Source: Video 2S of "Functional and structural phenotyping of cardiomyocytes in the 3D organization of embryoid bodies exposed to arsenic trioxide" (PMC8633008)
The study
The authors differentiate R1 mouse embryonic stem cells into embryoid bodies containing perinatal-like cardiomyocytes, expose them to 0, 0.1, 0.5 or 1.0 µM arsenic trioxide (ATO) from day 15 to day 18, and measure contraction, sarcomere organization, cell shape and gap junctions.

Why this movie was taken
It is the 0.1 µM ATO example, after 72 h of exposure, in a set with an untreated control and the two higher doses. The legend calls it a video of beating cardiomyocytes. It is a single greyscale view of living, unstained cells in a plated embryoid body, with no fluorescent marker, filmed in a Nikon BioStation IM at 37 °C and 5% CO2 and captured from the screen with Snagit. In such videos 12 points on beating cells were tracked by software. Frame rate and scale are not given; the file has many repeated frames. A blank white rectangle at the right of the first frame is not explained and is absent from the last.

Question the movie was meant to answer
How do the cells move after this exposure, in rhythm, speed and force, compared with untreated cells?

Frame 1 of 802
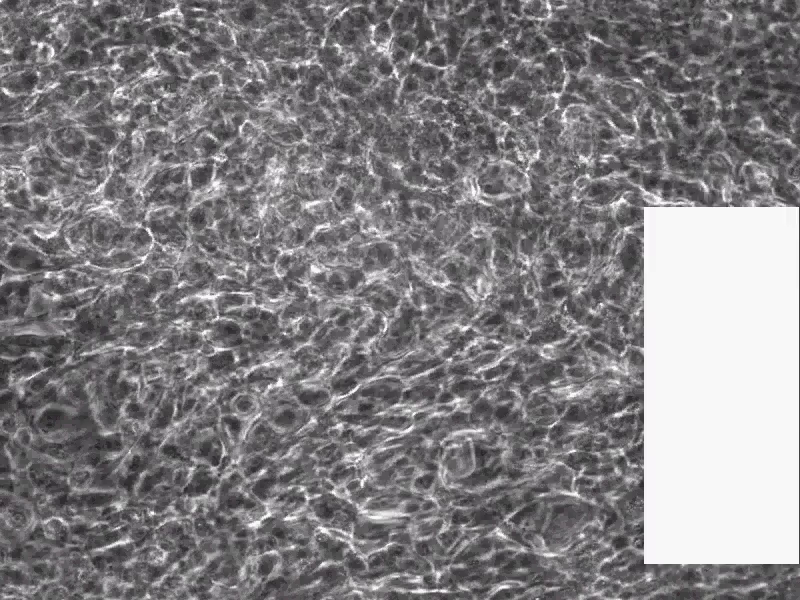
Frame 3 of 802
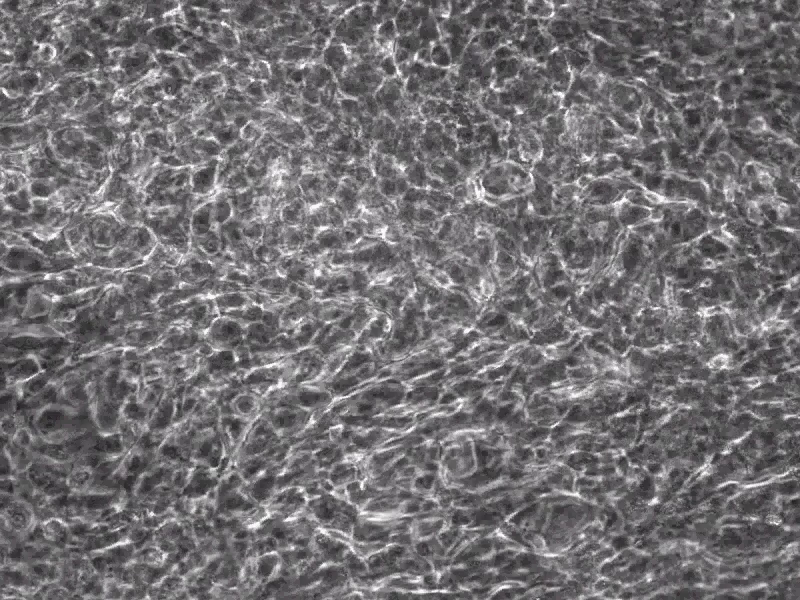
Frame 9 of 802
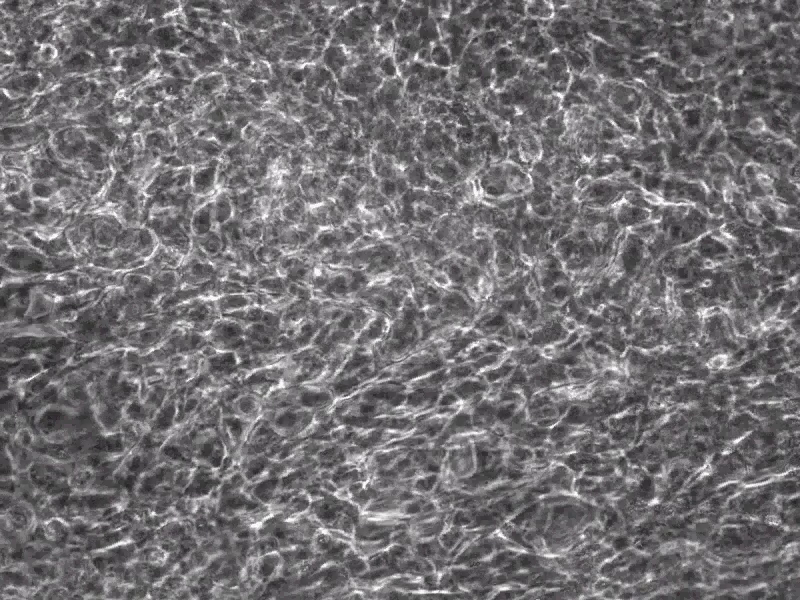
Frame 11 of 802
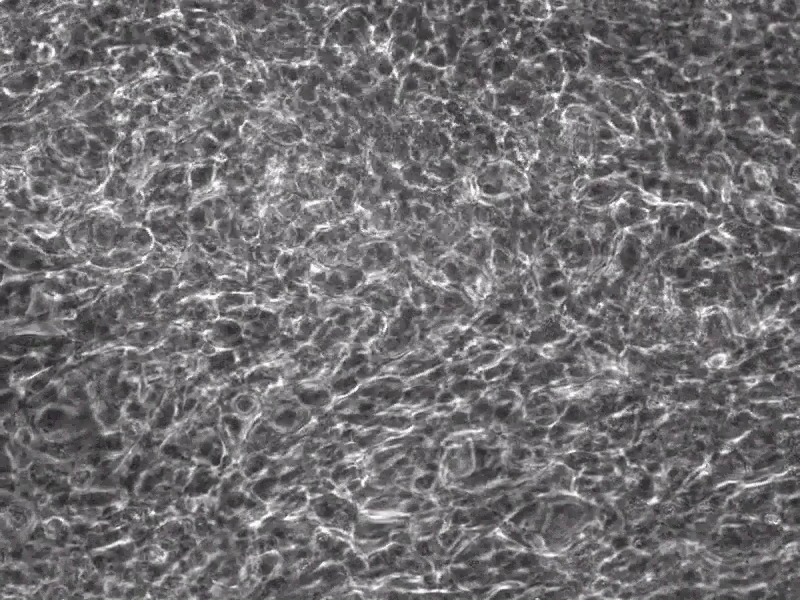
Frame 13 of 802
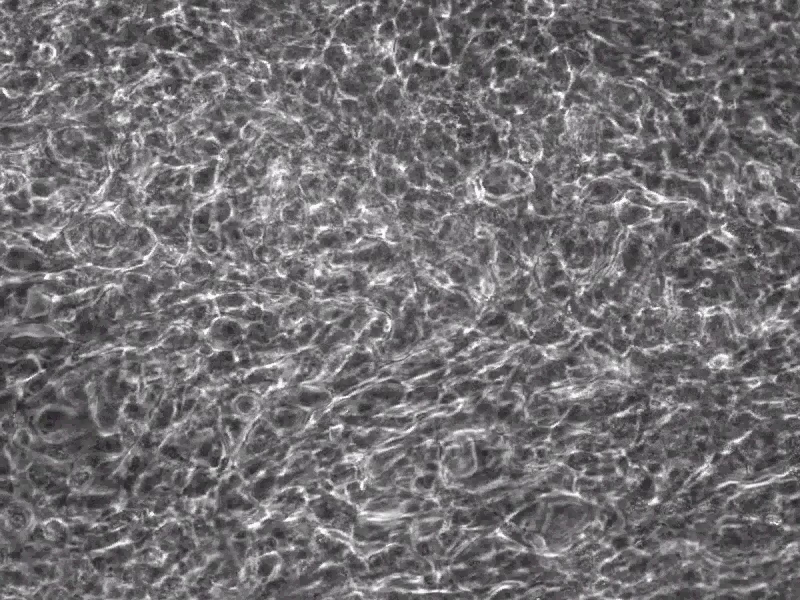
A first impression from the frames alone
One small body travels steadily through beating tissue while its neighbours stay in place. Seen: the kymograph shows a bright track moving toward the upper edge through almost the whole movie, while borders above and below it remain level. The body brightens and becomes more compact, and its path is close to steady rather than returning after each beat. Inference: this could be a migrating non-muscle or phagocytic cell, a cell being extruded, or a loose dead cell carried over the surface. Net travel while the supporting tissue only oscillates suggests either active motility or ratchet-like transport by asymmetric beats. Its identity is unknown, so it says nothing about arsenic toxicity.

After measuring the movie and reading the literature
One small body crosses beating heart tissue
In one film of beating mouse stem-cell heart tissue, a single granular body, possibly a wandering non-muscle cell, moves about its own width over the film while the tissue around it only beats in place.

What cannot be tested comes first. The cells are unlabelled, there is no scale or certain frame rate, and no blocked-beating or death-stain control. So the body's identity and what drives it are inference from one example.

What is seen is solid. One granular body near the right edge, 1 body in 1 of 4 movies, moves 20.6 px upward across 273 resting frames, while structures just above and below move 1.0 and 0.4 px and the field drifts by no more than 0.25 px. Leaving out every disturbed stretch still gives 19.1 px, upward in 9 of 9 steps. A blind search over 6,650 points put all ten largest displacements at this body and the strip behind it. The control, 0.5 and 1.0 µM movies show nothing above 6 px; the same search found this body pasted into them in 30 of 30 trials, and a frozen copy in 0 of 30.

The first description needs narrowing. Speed rises and falls. The body is diffuse at first and becomes compact and bright only in the second half, so its identity is carried through a change of appearance, with match values as low as 0.62. At frames 271, 297, 299, 561 and 795 it looks like frames 24-102 away while most of the picture is a copy. A second spot across the field shifts the same way in 7 of 9 such flips, but other regions show no clear coupling. Misordered frames or blocks are likely, not shown. Because rest frames are largely copies, whether steps fall within or between beats cannot be answered.

A crawling non-muscle cell is the best reading, about 55%. Body and tail move together and deform, and travel is vertical while the local beat is mainly horizontal, which speaks against a simple beat ratchet. A dying cell (20%), passive transport (13%) and successive structures coming into focus (10%) remain open. At the published 1.64 Hz the movie lasts about 54 s; an assumed cell width gives roughly 10 µm/min, near the 7-10 µm/min of heart leukocytes. Leukocytes form in mouse embryoid bodies by day 15. That is compatibility, not identification.

In the passages and figures opened, the paper reports only contraction and fixed-cell data. A motile cell in a mixed embryoid body is ordinary, and one field per dose says nothing about arsenic.

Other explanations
(a) Rounding, blebbing or extruding dying cell (about 20%). For: compaction and brightening after file 420. Against: about 13 px of travel comes before compaction is marked (y 174.5 to about 161 by file 495). No death dye. 
(b) Loose cell or debris moved by the beats or by medium flow (about 13%). For: steps sum to -23.7 px across contractions and +1.9 px within rest. But rest frames are largely copies (median 86% identical pixels), so this has no power either way. Against: deformation, and travel at right angles to the mean beat. Flow is untested. 
(c) Different structures coming into focus in turn (about 10%). For: appearance change and chain correlations as low as 0.62. Against: coherent upward shift over several grid points; mean brightness of nearby tissue steady at 105.7-106.0, although brightness alone does not prove constant focus. 
(d) Recording artefact for the whole trend (about 2%): removing disturbed spans leaves 19.1 px. 
(e) Stage or tissue drift: rejected, <=0.25 px.

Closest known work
Nearest: PMC7010807 (opened, passages): leukocytes crawl and migrate through beating heart tissue at about 7-10 µm/min; same behaviour, but in living animals with labelled cells. PMC10339090 (opened, passages): CD68+ and CD69+ cells form in beating mouse embryoid bodies by day 15; same system, no live tracking in the passages read. Left as new: only one unlabelled example in a stem-cell-derived beating sheet, with identity unproven. PMC4597215 (opened, passages): same laboratory, BioStation beating movies and doses; no motile cell in passages searched, its movies not seen. PMC13428528 (opened, short abstract): macrophages in heart assembloids; no speeds in the passage returned. PMC8886216 (opened, word search): no mention of debris, drift or floating cells. PMC8216718 (not opened, abstract): cardiomyocyte extrusion in zebrafish.

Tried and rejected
Within-rest against across-beat steps: no power, because rest frames are copies. First cross-movie search returned no output; redone and given positive and negative controls. Local out-of-phase twitch as the cause of the jitter: patch shifts <=0.1 px, not supported. First apparent-time estimate too noisy, 58 of 273 frames flagged; replaced by checks. Quiet-patch regression cannot reveal misordering because skipped blocks are carried forward, so its silence is not evidence. One figure request used a wrong name.

